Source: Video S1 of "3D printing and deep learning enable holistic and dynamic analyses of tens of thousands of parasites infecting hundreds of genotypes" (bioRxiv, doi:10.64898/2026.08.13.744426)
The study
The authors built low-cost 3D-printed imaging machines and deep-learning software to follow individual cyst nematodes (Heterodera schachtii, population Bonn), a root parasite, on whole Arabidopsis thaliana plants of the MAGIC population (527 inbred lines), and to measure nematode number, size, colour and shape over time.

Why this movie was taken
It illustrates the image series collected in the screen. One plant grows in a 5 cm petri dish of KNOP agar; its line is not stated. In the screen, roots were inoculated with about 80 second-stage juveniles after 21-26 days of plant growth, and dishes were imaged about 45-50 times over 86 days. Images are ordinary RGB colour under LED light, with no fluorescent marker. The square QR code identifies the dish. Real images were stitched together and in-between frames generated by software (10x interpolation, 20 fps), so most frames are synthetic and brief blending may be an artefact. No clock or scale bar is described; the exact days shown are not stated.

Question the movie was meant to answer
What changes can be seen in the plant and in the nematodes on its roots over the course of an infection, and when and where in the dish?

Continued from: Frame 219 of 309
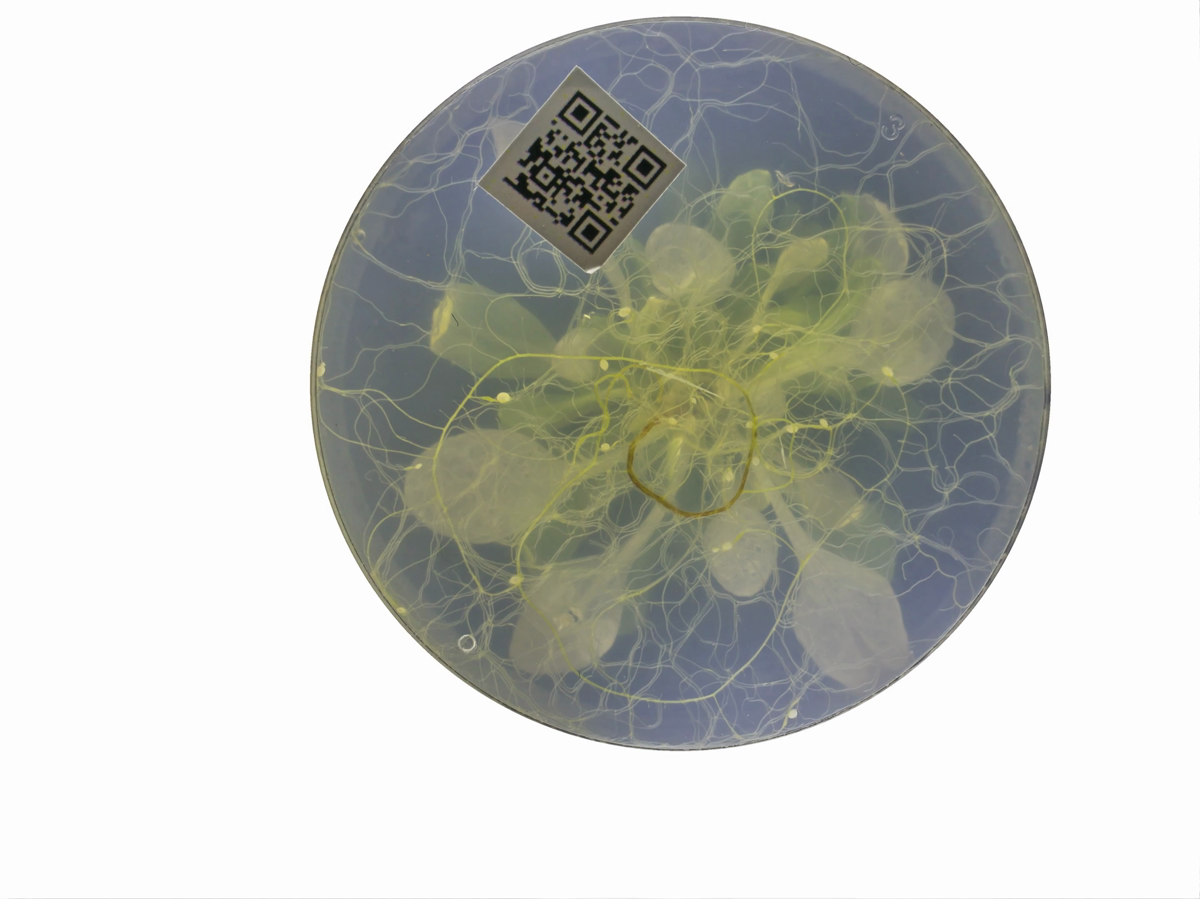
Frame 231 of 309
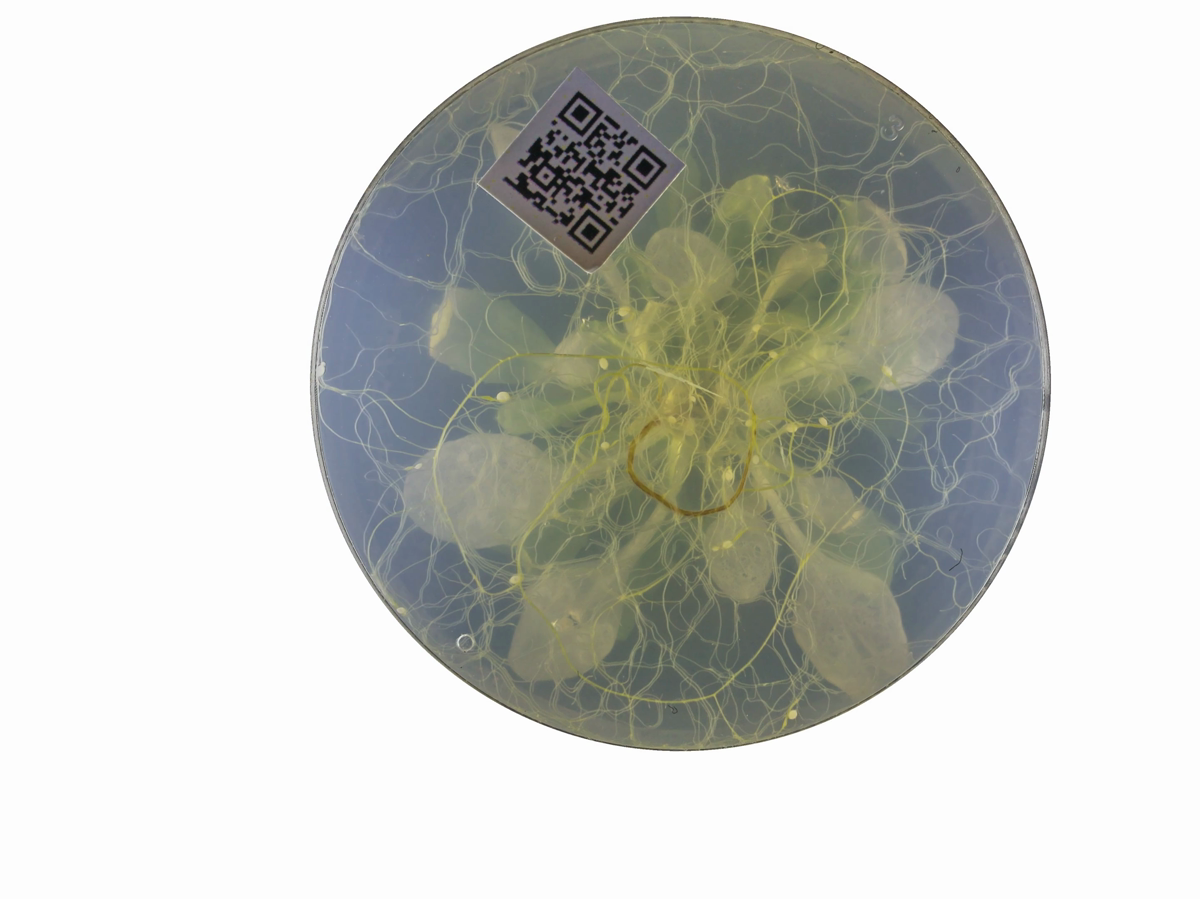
The females persist on their feeding sites while the plant's older leaves stay depleted of chlorophyll, and a new small parasite may be showing. The bodies beside the crown, on the side root near the long curved root and near the lower rim keep their places and outlines. They turn from yellowish to whiter as the dish's tint changes, with no lasting darkening, so I see no female tanning into a cyst. On a fine root near the lower rim, not far from an established female, a tiny pale spot appears on a slightly thickened stretch. This resembles the earliest sign of the first nematodes, but it needs to persist.

The large old blades return from grey to opaque beige, and the long curved root loses much of its yellow and looks dull brown along part of its length. Degraded tissue should not recover in this way, so illumination, rather than tissue, explains most of these colour changes. The older leaves still contrast with green younger ones, so senescence itself stands.

The brown looping root stays intact. Tissue at the crown is slightly browner than its surroundings, as it was before this interval, so this is not new.

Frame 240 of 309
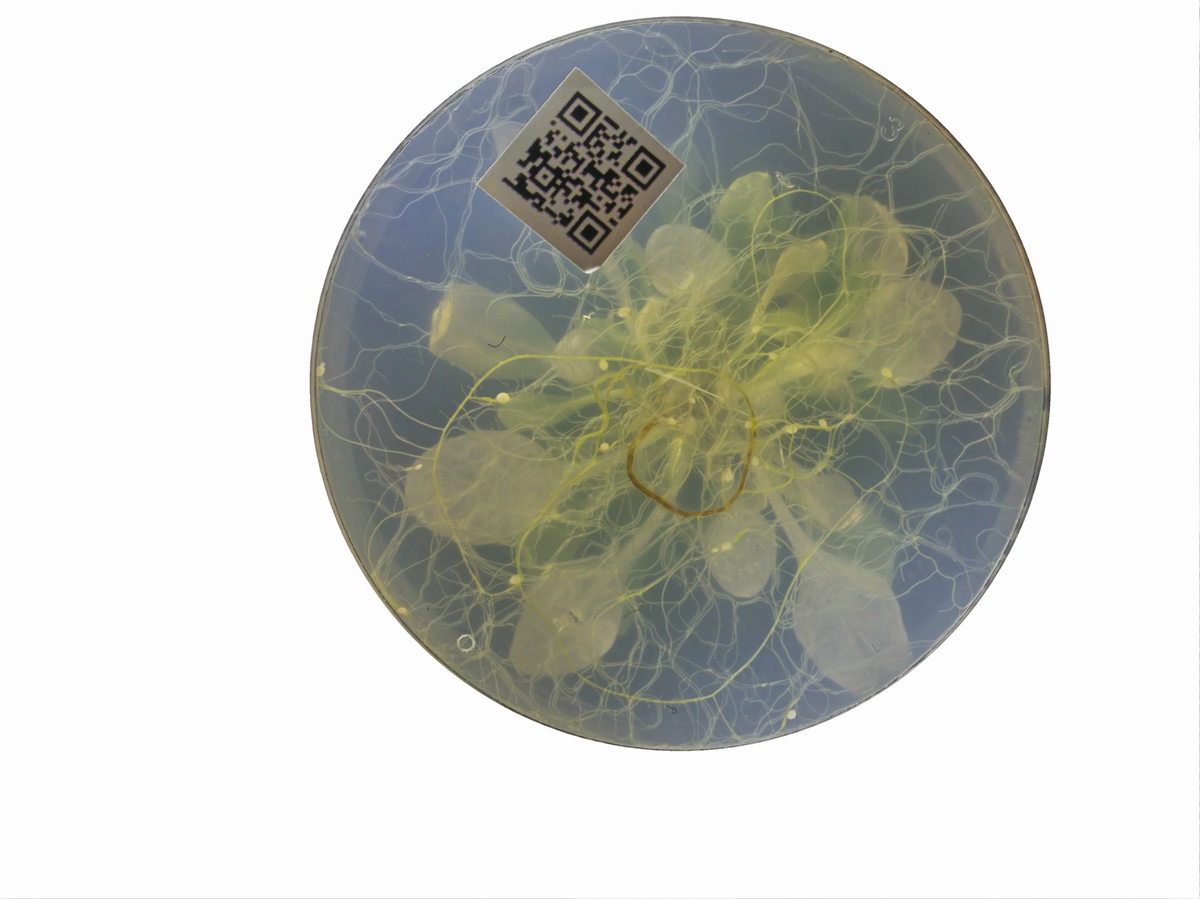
One more of the host's older leaves is probably giving up chlorophyll. The blade between the tag and the long curved root was pale only toward its tip and still green toward the crown; the pallor now covers most of it, deepening gradually over the first half of the interval and then holding. The smaller leaf just below it stays green under the same light, so a tint shift alone explains this poorly, although flattening against the agar could contribute. Dismantling chloroplasts there would release nitrogen for younger tissue.

The females beside the crown, on the side root and at the rim remain pale, smooth and the same size. They show no sign of starving or of tanning into cysts as this source leaf fades, perhaps because greener leaves still supply their roots. The tiny spot on the fine root near the lower rim persists and brightens, which strengthens the case for a late nematode, and a pale oval is now discernible on roots at the rim beside the tag. The looping root is still brown and intact, and the crown keeps its slight brown tint without deepening. The dark curl appearing on the fading blade is attached to no root and is probably another fibre.

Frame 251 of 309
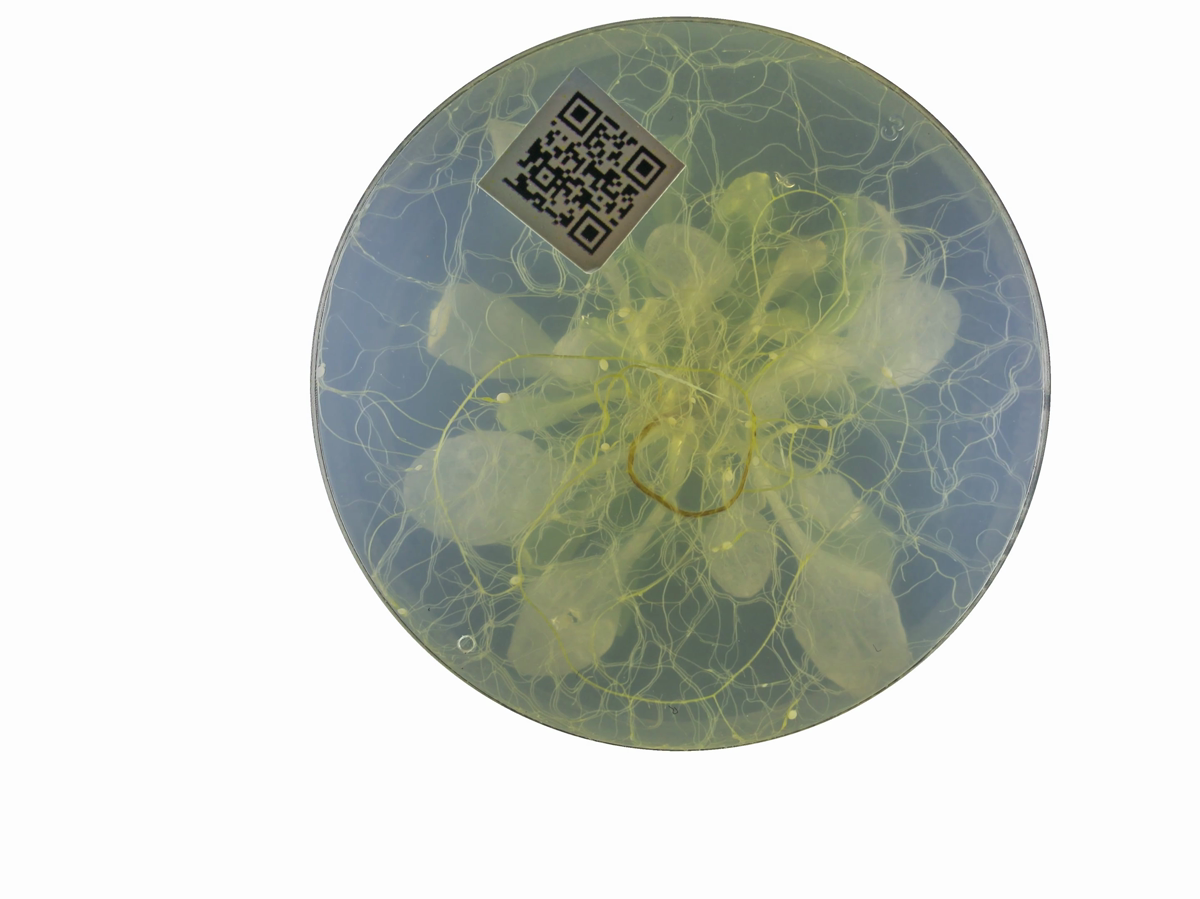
Host and established parasites are mostly in a holding phase, with the first females still in place. Those beside the crown, on the side root near the long curved root and near the rim keep their positions and smooth outlines, and none darkens into a cyst. The knob on the rim female is still there. The body at the edge of the large round leaf on the far side becomes harder to see as that blade turns whiter, which is more likely lost contrast than a departing male. The late bodies on the fine root near the lower rim and at the rim beside the tag persist, so they are probably nematodes rather than passing marks.

The blade between the tag and the long curved root stays pale while the smaller leaf below it stays green, so its chlorophyll loss is probably real. Whitening of the far-side leaf may continue senescence, but the light shifts unevenly across the dish, so this needs to persist.

The crown looks less brown only because the whole dish does; it remains slightly browner than the roots around it, with no sign of change. The looping root remains brown and intact under the same light, so its discolouration is real tissue change. The dark curl has gone, as expected of a fibre.

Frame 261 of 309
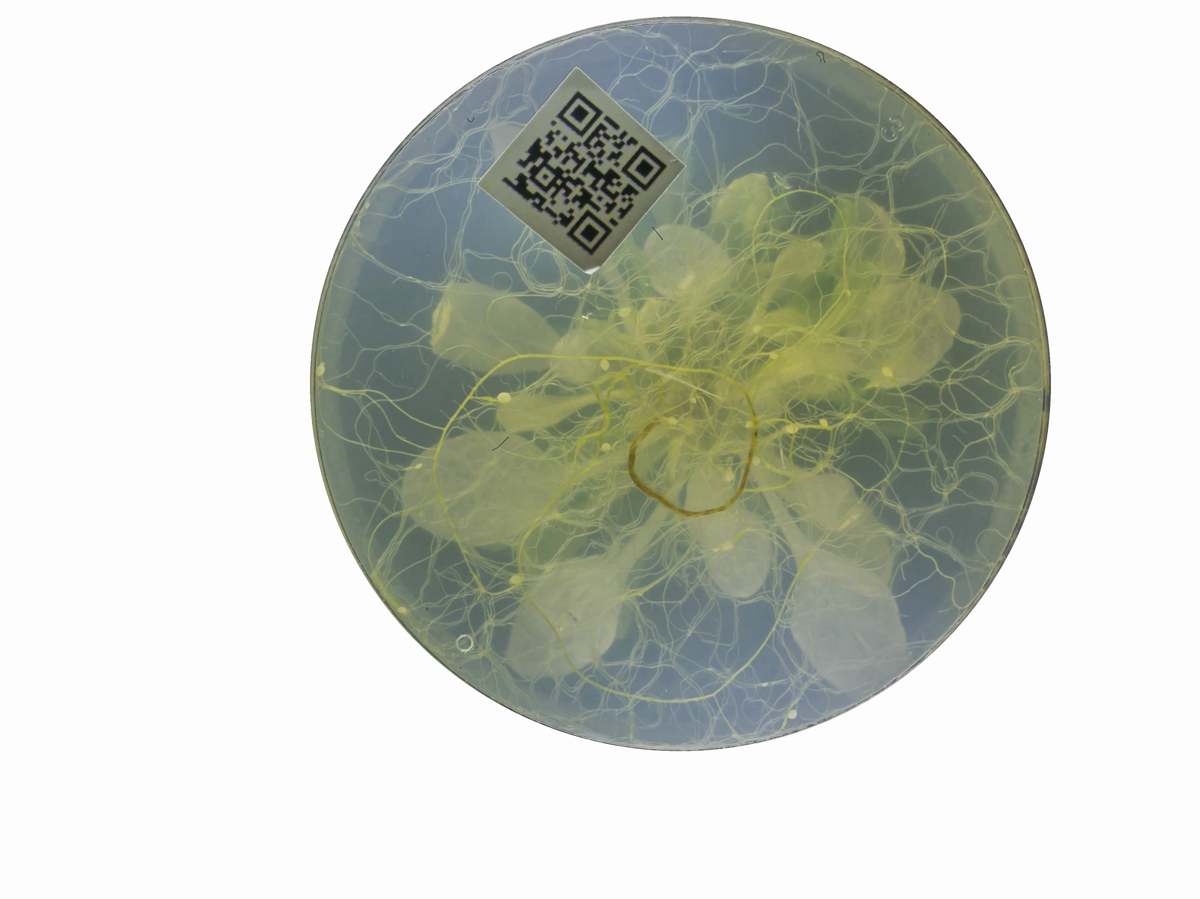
A late set of nematodes is probably developing while the older females hold. At the rim beside the tag, the faint pale bodies become at least two distinct ovals sitting on roots that lie along the dish wall, and the small one on the fine root near the lower rim is still there and slightly larger. They lie on peripheral roots, unlike most of the first group, which is what would be expected if juveniles entered the root tissue that grew last. Slow members of the first inoculation could also look like this.

The females around the crown, on the side root near the long curved root and at the rim keep their positions and smooth, pale outlines, and none has tanned. The body at the edge of the large round leaf on the far side becomes distinct again in the same place, which supports a sedentary female and rules against a male having left.

That leaf gradually returns from white to yellow-beige as the uneven lighting shifts, so the whitening I tentatively linked to continuing senescence was probably illumination. The round blade by the tag and the small one below the crown turn whiter where the light is now bluer, so they do not show fresh chlorophyll loss either. The looping root stays brown and intact, and the main root layout holds.

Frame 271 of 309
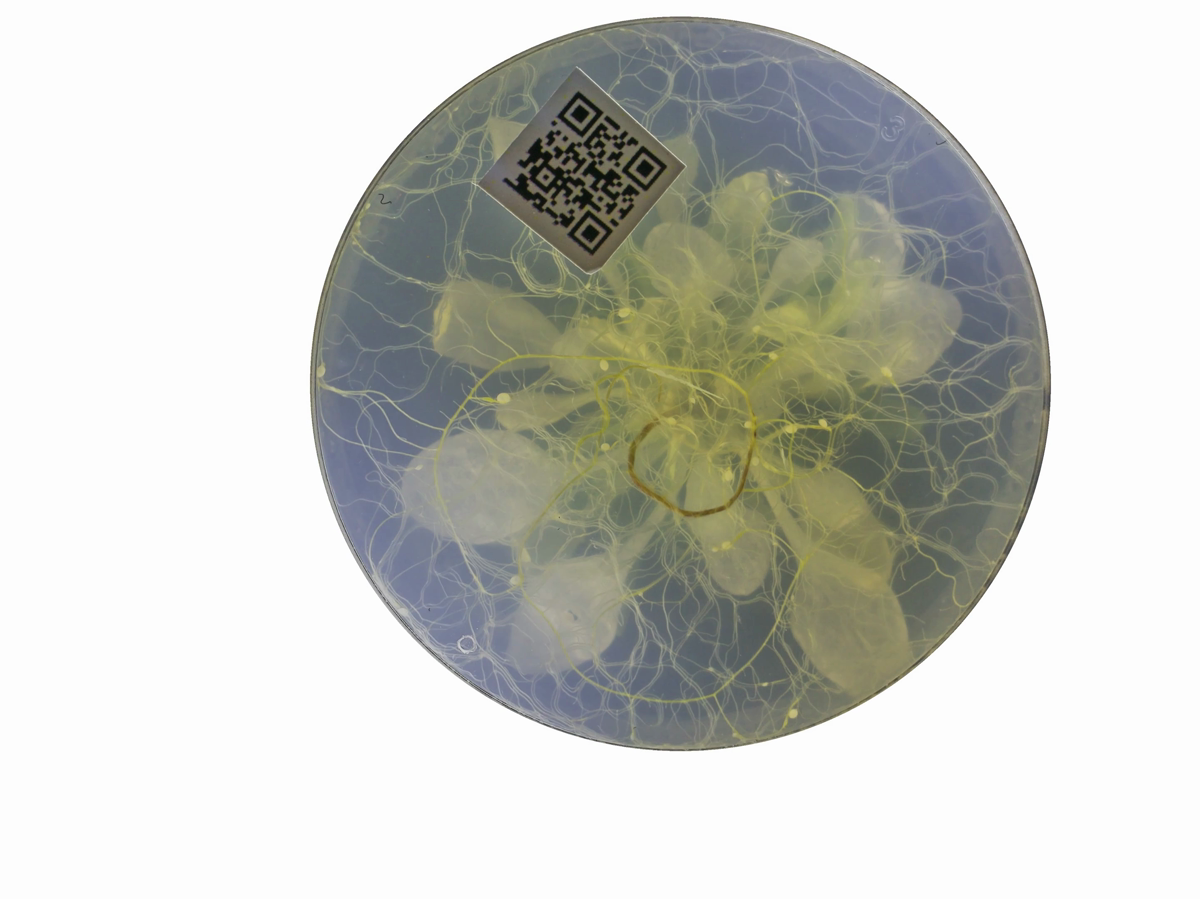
The late set of nematodes becomes plainer while the older females hold. Several pale ovals now line the roots at the rim beside the tag, and a second small body shows on a fine root near the lower rim, close to the one already there. Their position on roots that filled the periphery late, and their small size, suggest recent development. The pale bodies around the crown, on the side root beside the long curved root and at the rim keep their places, size and smooth outlines. The knob on the rim female shrinks and dulls. None tans, so there is still no visible cyst. Sustained pallor does not prove that a female is still feeding or free of mature eggs: in other work females were still white five weeks after inoculation, when juveniles hatched readily from them (PMC8015330).

The small leaf beside the long curved root, which I have used as a green reference, gradually fades toward beige, as do blades on the far side of the crown. Senescence could be reaching these leaves, but the light turns bluer across those same areas, so the colour must persist before it counts. The large older blades whiten for the same reason. The lower one loses its sharp outer edge, probably by shifting against the agar.

The looping root stays brown and intact. The coiled roots beside the crown look duller, but the light makes this uncertain. A few fine tips still extend beside the tag.

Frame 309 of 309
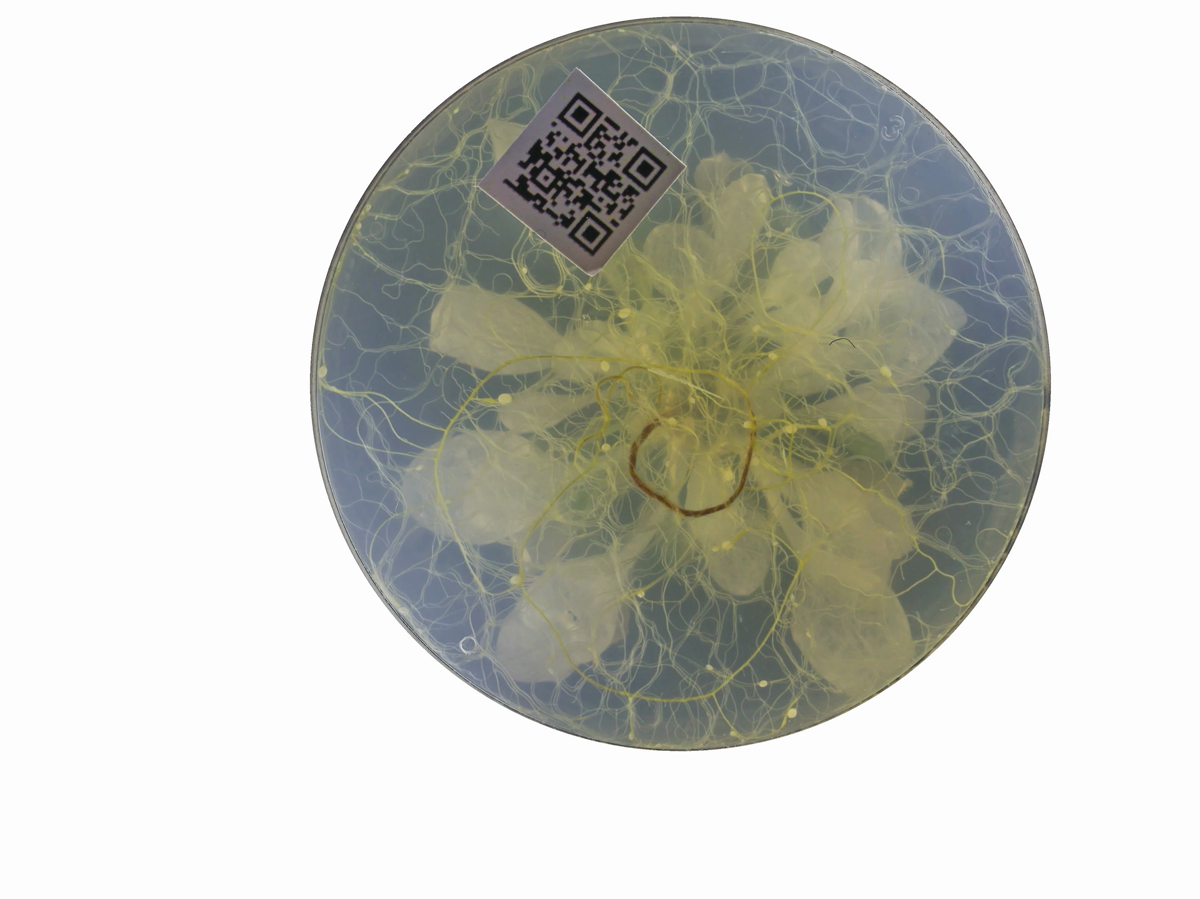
The host is losing more of its source leaves to senescence, while late nematodes go on growing. The small leaf beside the long curved root and the blades on the far side of the crown stay beige as the dish's tint turns less blue, so the fading I held back on last time now looks like real chlorophyll loss. A pale blade also comes into clearer view there, probably by settling on the agar.

Near the lower rim, the small body on the fine root swells from about 0.4 by 0.25 to 0.6 by 0.45 mm, and its neighbour also enlarges. Others become distinct on the coiled root below the tag and near the lower leaves, and the ovals at the tag-side rim persist. They are probably late-developing females. A second generation is possible, but I see no hatching or invasion. Their growth shows that some roots still deliver food despite the declining rosette. The established females keep their places, size and pallor, and the movie ends without a clear tanned cyst.

The looping root deepens from brown to red-brown without collapsing, and the browning is no longer local: the coiled thick roots beside the crown turn brown gradually, and part of the long curved root dulls late. Phenolic oxidation in ageing or dead tissue would fit, with the oldest, thickest roots affected first.

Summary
Arabidopsis* leaves load sugar into phloem that supplies the roots. From other work, *Heterodera* juveniles tap it through a syncytium, a feeding site of fused root cells. At frame 1 the host was green with sparse roots and no certain nematode. A first pale dot and a thickened root stretch showed by frame 27, and several pale, immobile bodies by frame 41, mostly near the crown. They then swelled: the clearest went from about 0.4 by 0.26 mm at frame 41 to 0.9 by 0.64 mm at frame 137, and changed little after about frame 160. Others, including some at the rim, started later and enlarged up to about frame 185 or beyond. Older leaves began losing chlorophyll around frames 119-137, and by frame 309 almost the whole visible rosette was pale. Roots extended fast at first, slowed through frames 27-85, then steadily filled the dish. A thick root looping beside the crown yellowed, browned between frames 146 and 185, and was red-brown at the end, when neighbouring thick roots were browning too. A late set of small bodies appeared from about frame 231, at the lower rim and beside the tag, and grew until the end. No female clearly tanned into a cyst.

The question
The movie answers it partly. It shows clearly that roots spread from crown to rim (frames 1, 86, 145, 231, 309), that leaves senesce from the older blades to nearly all of them (137-309), and that browning starts in one looping root (from about 151) and reaches its neighbours (by 309). Nematodes become visible first near the crown (27-66), then also at the rim (71-137), with a late set mainly on peripheral roots (231-309). Swollen yellow root beside several bodies probably marks syncytia, but invasion, sex and eggs cannot be seen. A pale knob on one rim female (about 191-261) may be an egg-bearing matrix, which is only a guess. Unknown days and synthetic frames prevent growth rates, shifting tint weakens colour readings, and without an uninfected control the decline cannot be attributed to the parasite.

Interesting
First, females stopped growing at different times and stayed pale while the rosette faded. Pallor does not show that they still feed or lack mature eggs: on cabbage, females five weeks after inoculation were still white yet many juveniles hatched from them (PMC8015330), and in one Arabidopsis study brown cysts were collected at eight weeks (PMC3883288). I am confident of the persistence, not the cause. Labelled sugar fed to leaves, sections of syncytia and egg viability tests would separate feeding from a finished female.

Second, small bodies appeared late on roots that had filled the edge of the dish, and two near the lower rim clearly grew. They could be a second generation or slow members of the first; I am fairly confident that they are nematodes. Sampling dishes for newly hatched juveniles, or removing first females before they produce eggs, would test this.

Third, the looping root thickened, yellowed and browned, and other thick roots near the crown followed while thin peripheral ones stayed pale. Secondary growth followed by suberin or phenolic deposition, or death of the oldest roots, could explain it. The browning is clear, but a link to infection is only a guess. Suberin and lignin stains, viability dyes and uninfected plants of the same line would test it.

